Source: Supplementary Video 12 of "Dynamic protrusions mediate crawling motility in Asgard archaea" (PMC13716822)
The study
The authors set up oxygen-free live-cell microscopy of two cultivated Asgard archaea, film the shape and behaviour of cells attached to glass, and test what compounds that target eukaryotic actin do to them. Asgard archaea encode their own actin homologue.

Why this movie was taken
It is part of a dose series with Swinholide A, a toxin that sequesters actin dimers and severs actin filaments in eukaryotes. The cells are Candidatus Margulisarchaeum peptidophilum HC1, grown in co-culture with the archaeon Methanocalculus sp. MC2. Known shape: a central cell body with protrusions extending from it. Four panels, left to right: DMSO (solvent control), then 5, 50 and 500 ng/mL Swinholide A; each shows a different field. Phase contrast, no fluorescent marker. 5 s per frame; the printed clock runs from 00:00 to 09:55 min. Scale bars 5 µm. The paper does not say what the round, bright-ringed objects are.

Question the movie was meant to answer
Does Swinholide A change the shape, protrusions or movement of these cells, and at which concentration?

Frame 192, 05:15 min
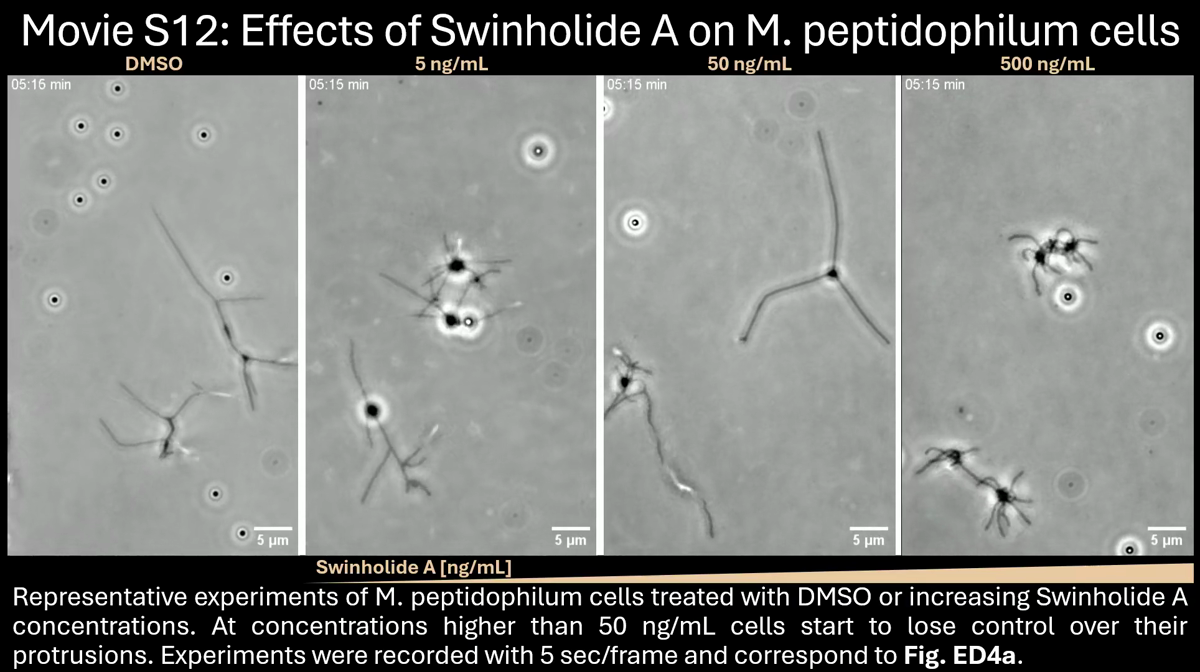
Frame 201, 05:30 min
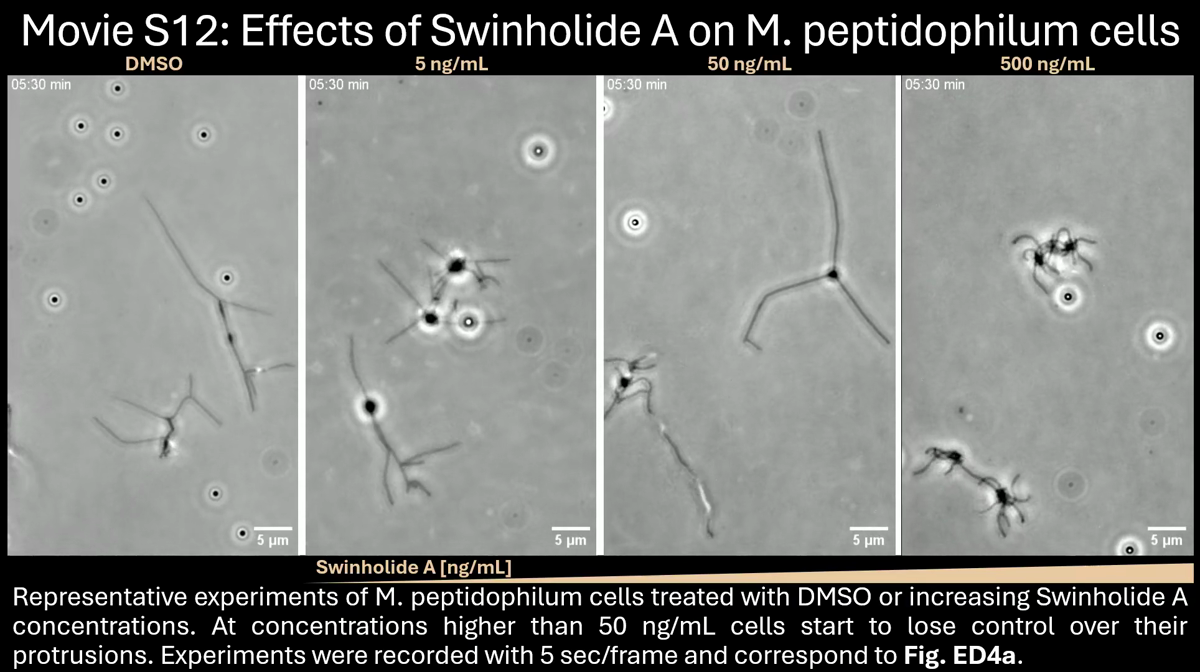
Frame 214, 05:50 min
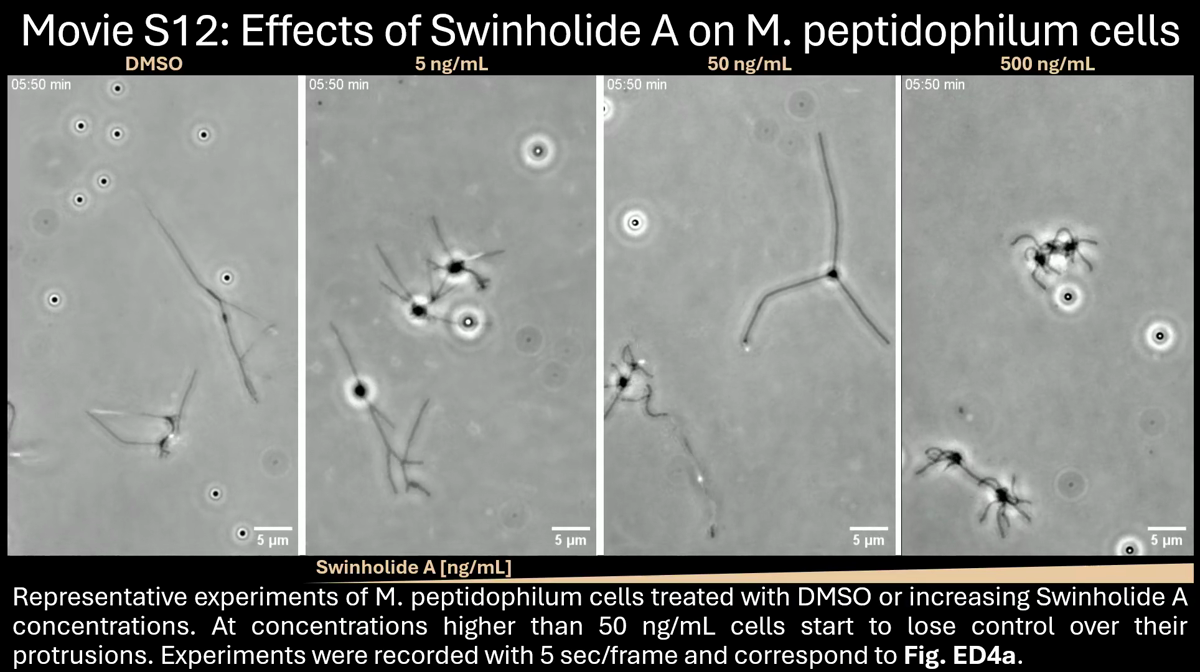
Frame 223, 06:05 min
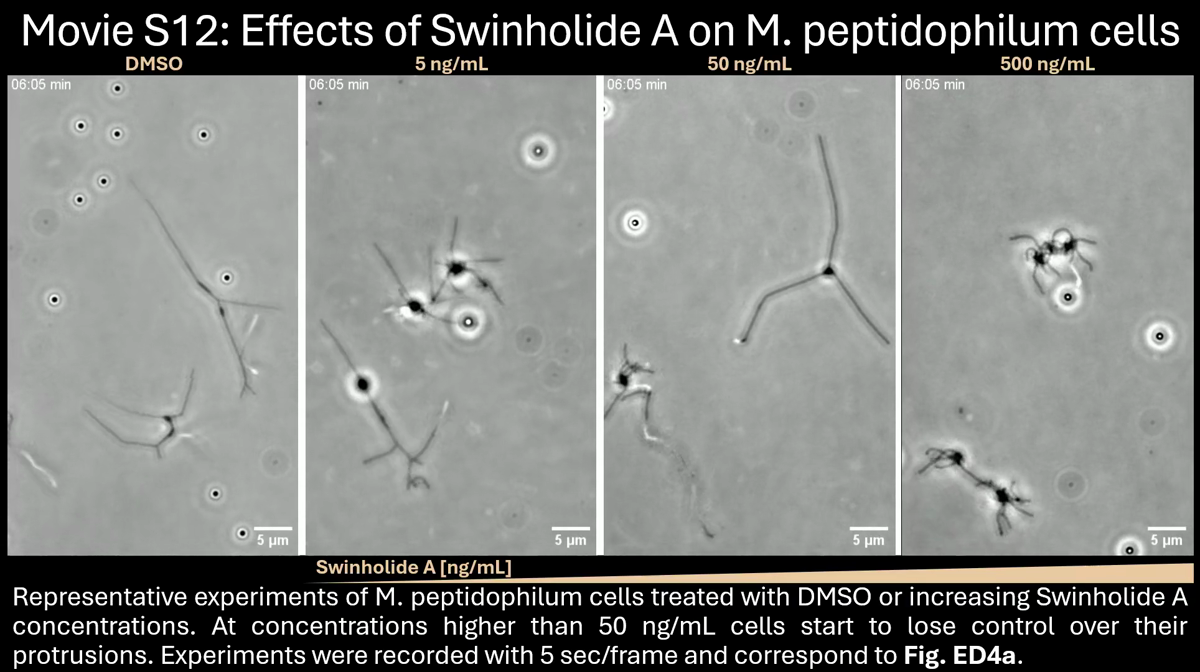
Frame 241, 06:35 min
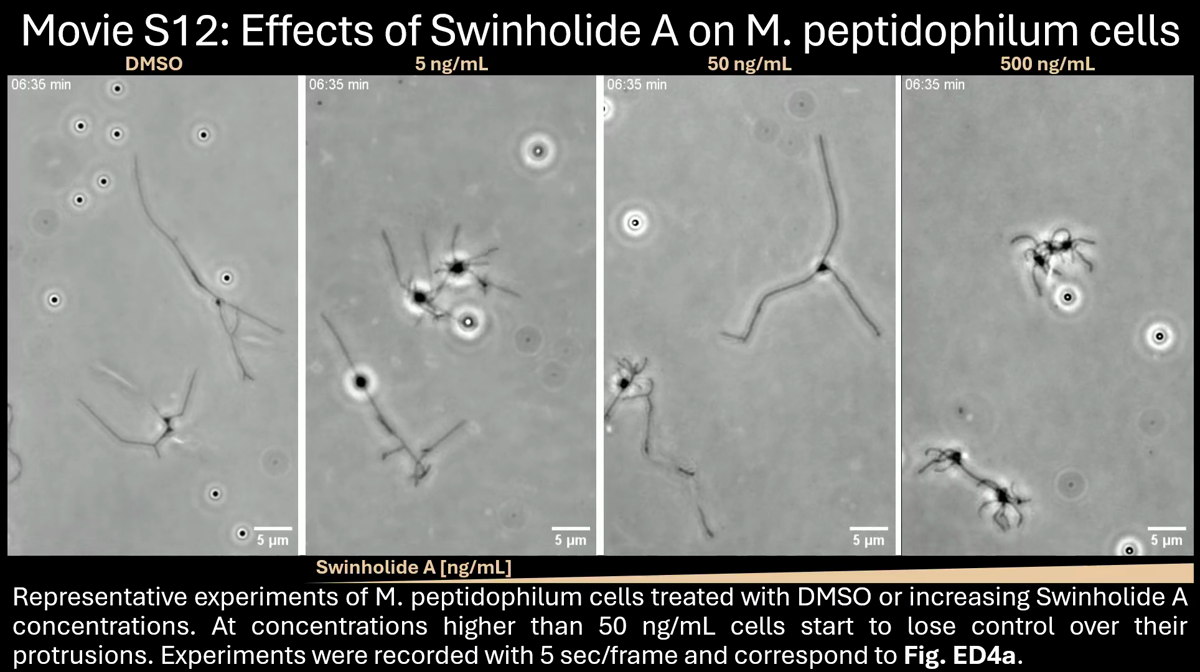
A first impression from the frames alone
The cell body travels as two dense swellings in tandem, joined by a thin tube. Seen: from about 05:05-05:30 the cell has no single compact body. It has two spindle-like dense parts a few micrometres apart that both advance along the leading arm until the end. Their spacing varies somewhat but they neither merge nor part. The notes describe their advance but not why there are two. Inference: the contents could be split into two compartments (two chromosomes, a stage before division, or cytoplasm squeezed into beads by membrane tension). Changing spacing could show whether front and rear parts take turns moving. Phase contrast shows only dense material, not DNA.

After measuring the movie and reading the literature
One archaeal cell crawls with two cell bodies
What looks like one untreated archaeal cell crawls about 20 micrometres with two dense bodies in step along one thin arm; the authors told their reviewers that such two-bodied cells occur now and then and left the cause for a later paper.

No stain for membrane or DNA exists for these cells, so the first reader's ideas about compartments and chromosomes cannot be tested here. What follows is what can be seen.

The observation is right for one cell. From frame 198 to the end the upper solvent-control cell has two dense swellings about 3.5 µm apart. They advance about 21 µm along one arm without merging or separating.

Two details change. The double state is older than 05:05: a dark lobe stands beside the main node from about frame 41-50. The rear part later sits at a junction of arms and leaves it at frames 195-198, so it is a moving body, not a crossing. And the two do not take turns. Their speeds correlate at 0.80 with no lag. The same kind of test on swellings in another movie finds little coupling (0.01-0.20 overall), so it can detect independence, and moving in step is not a rule.

In Movie S11 one long tube holds three swellings. The count falls to two twice and rises to three twice within ten minutes. Whether these are fusions is unproven: dark area falls at the first merger and the merged body is smaller than its two precursors together.

Is the tandem one cell? Elsewhere in S11, two bodies that looked like one filament were two cells. Where their arms overlap the link is 5.5-6.0 px wide, though other parts of that link look single. In our cell the link's midpoint is 2.5-3.0 px, slightly thinner than the trailing arm. That counts against overlapping arms but not against two cells touching end to end. With the common origin, I favour one cell at about 60%, against 30% for two.

The authors already know of such cells. Their reply to a referee says they 'occasionally observe HC1 cells with two cell bodies (compare Movie S11)', do not know the cause, and keep it for a future manuscript. Their reviewer Figure 6 does not count them. The text passages read describe merging bodies only in L. ossiferum. Fig. 4 and Extended Data Fig. 4 could not be opened. The nearest other paper opened, PMC9834061, shows L. ossiferum protrusions connecting several larger bodies, in fixed views.

The two-bodied state is therefore real and acknowledged in print. Left as new are two small things: in-step travel in one cell, and a changing swelling count in one tube. Membrane and DNA stains would decide how many cells and genomes are involved.

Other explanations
1. Two cells in line, arms touching or overlapping: about 30%. For: in S11 two bodies that look like one filament are two cells, with a gap by frames 229-253; a foreign filament leaves the upper cell in frames 1-8; swellings in the S11 tube move independently. Against: thin link, common origin, no arm seen peeling away.
2. Pre-division state or two chromosomes: about 20%, compatible with the best explanation. For: a DNA-stained L. ossiferum pair is captioned 'potentially post division'. Against: division about once per 7 days or less. No DNA test here.
3. Membrane-tension beading: about 25%, compatible with the best explanation. For: mobile beads whose number changes in the S11 tube. Against: few, large, persistent beads; tension not measured.
4. One swelling is only a junction or folded arm: under 5% after frame 198, since it leaves the junction. True of its position at frames 171-192.
5. Optical or focus artefact: under 2%.

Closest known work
PMC13716822 (source; opened by passages, with Peer Review File): two-bodied HC1 cells acknowledged, cause open. Left as new: the measured in-step travel in 1 cell, and the changing swelling count in 1 tube.
PMC9834061 (opened by passages): nearest other paper. In L. ossiferum some protrusions connect multiple larger cell bodies. Same architecture; fixed in time, other lineage.
PMC12077186 (opened by passages): uncultivated Hodarchaeales-related cells with one DNA-bearing expansion at one pole; fixed, one swelling.
PMC7838353 (abstract only): Haloferax cells joined by cytoplasmic bridges.
PMC7018976 and PMC11706780 (abstracts only): beaded membrane tubes and axons, a physical analogy.
PMC11316595 (abstract only): Promethearchaeum, chains of blebs, non-motile.

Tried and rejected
Taking turns: rejected, r = 0.80 at lag 0 (control). Onset at 05:05: rejected. Rear swelling as a mere junction: rejected after frame 198.
In-step motion as a general rule: not supported, the S11 tube shows little coupling.
Proof of fusion in S11: failed. Dark area fell from 169-182 to about 145-160 px at the first merger, and the merged body (85-95 px) is smaller than the sum of its precursors (about 110-120 px), which could be overlap or a thickness effect. The count also flickers briefly (4 in 5 images).
Tube darkness in S11 is 25-33 left and 24-29 right of the swellings and 12-32 between them: no doubled arm, but no membrane test.
In the two-cell control several outer-arm samples missed the arm (depth near or below 0) and were ignored; in frames 31 and 111 the automatic peaks were not the two bodies.
Tracking before about frame 165 is unreliable because nearby nodes compete.

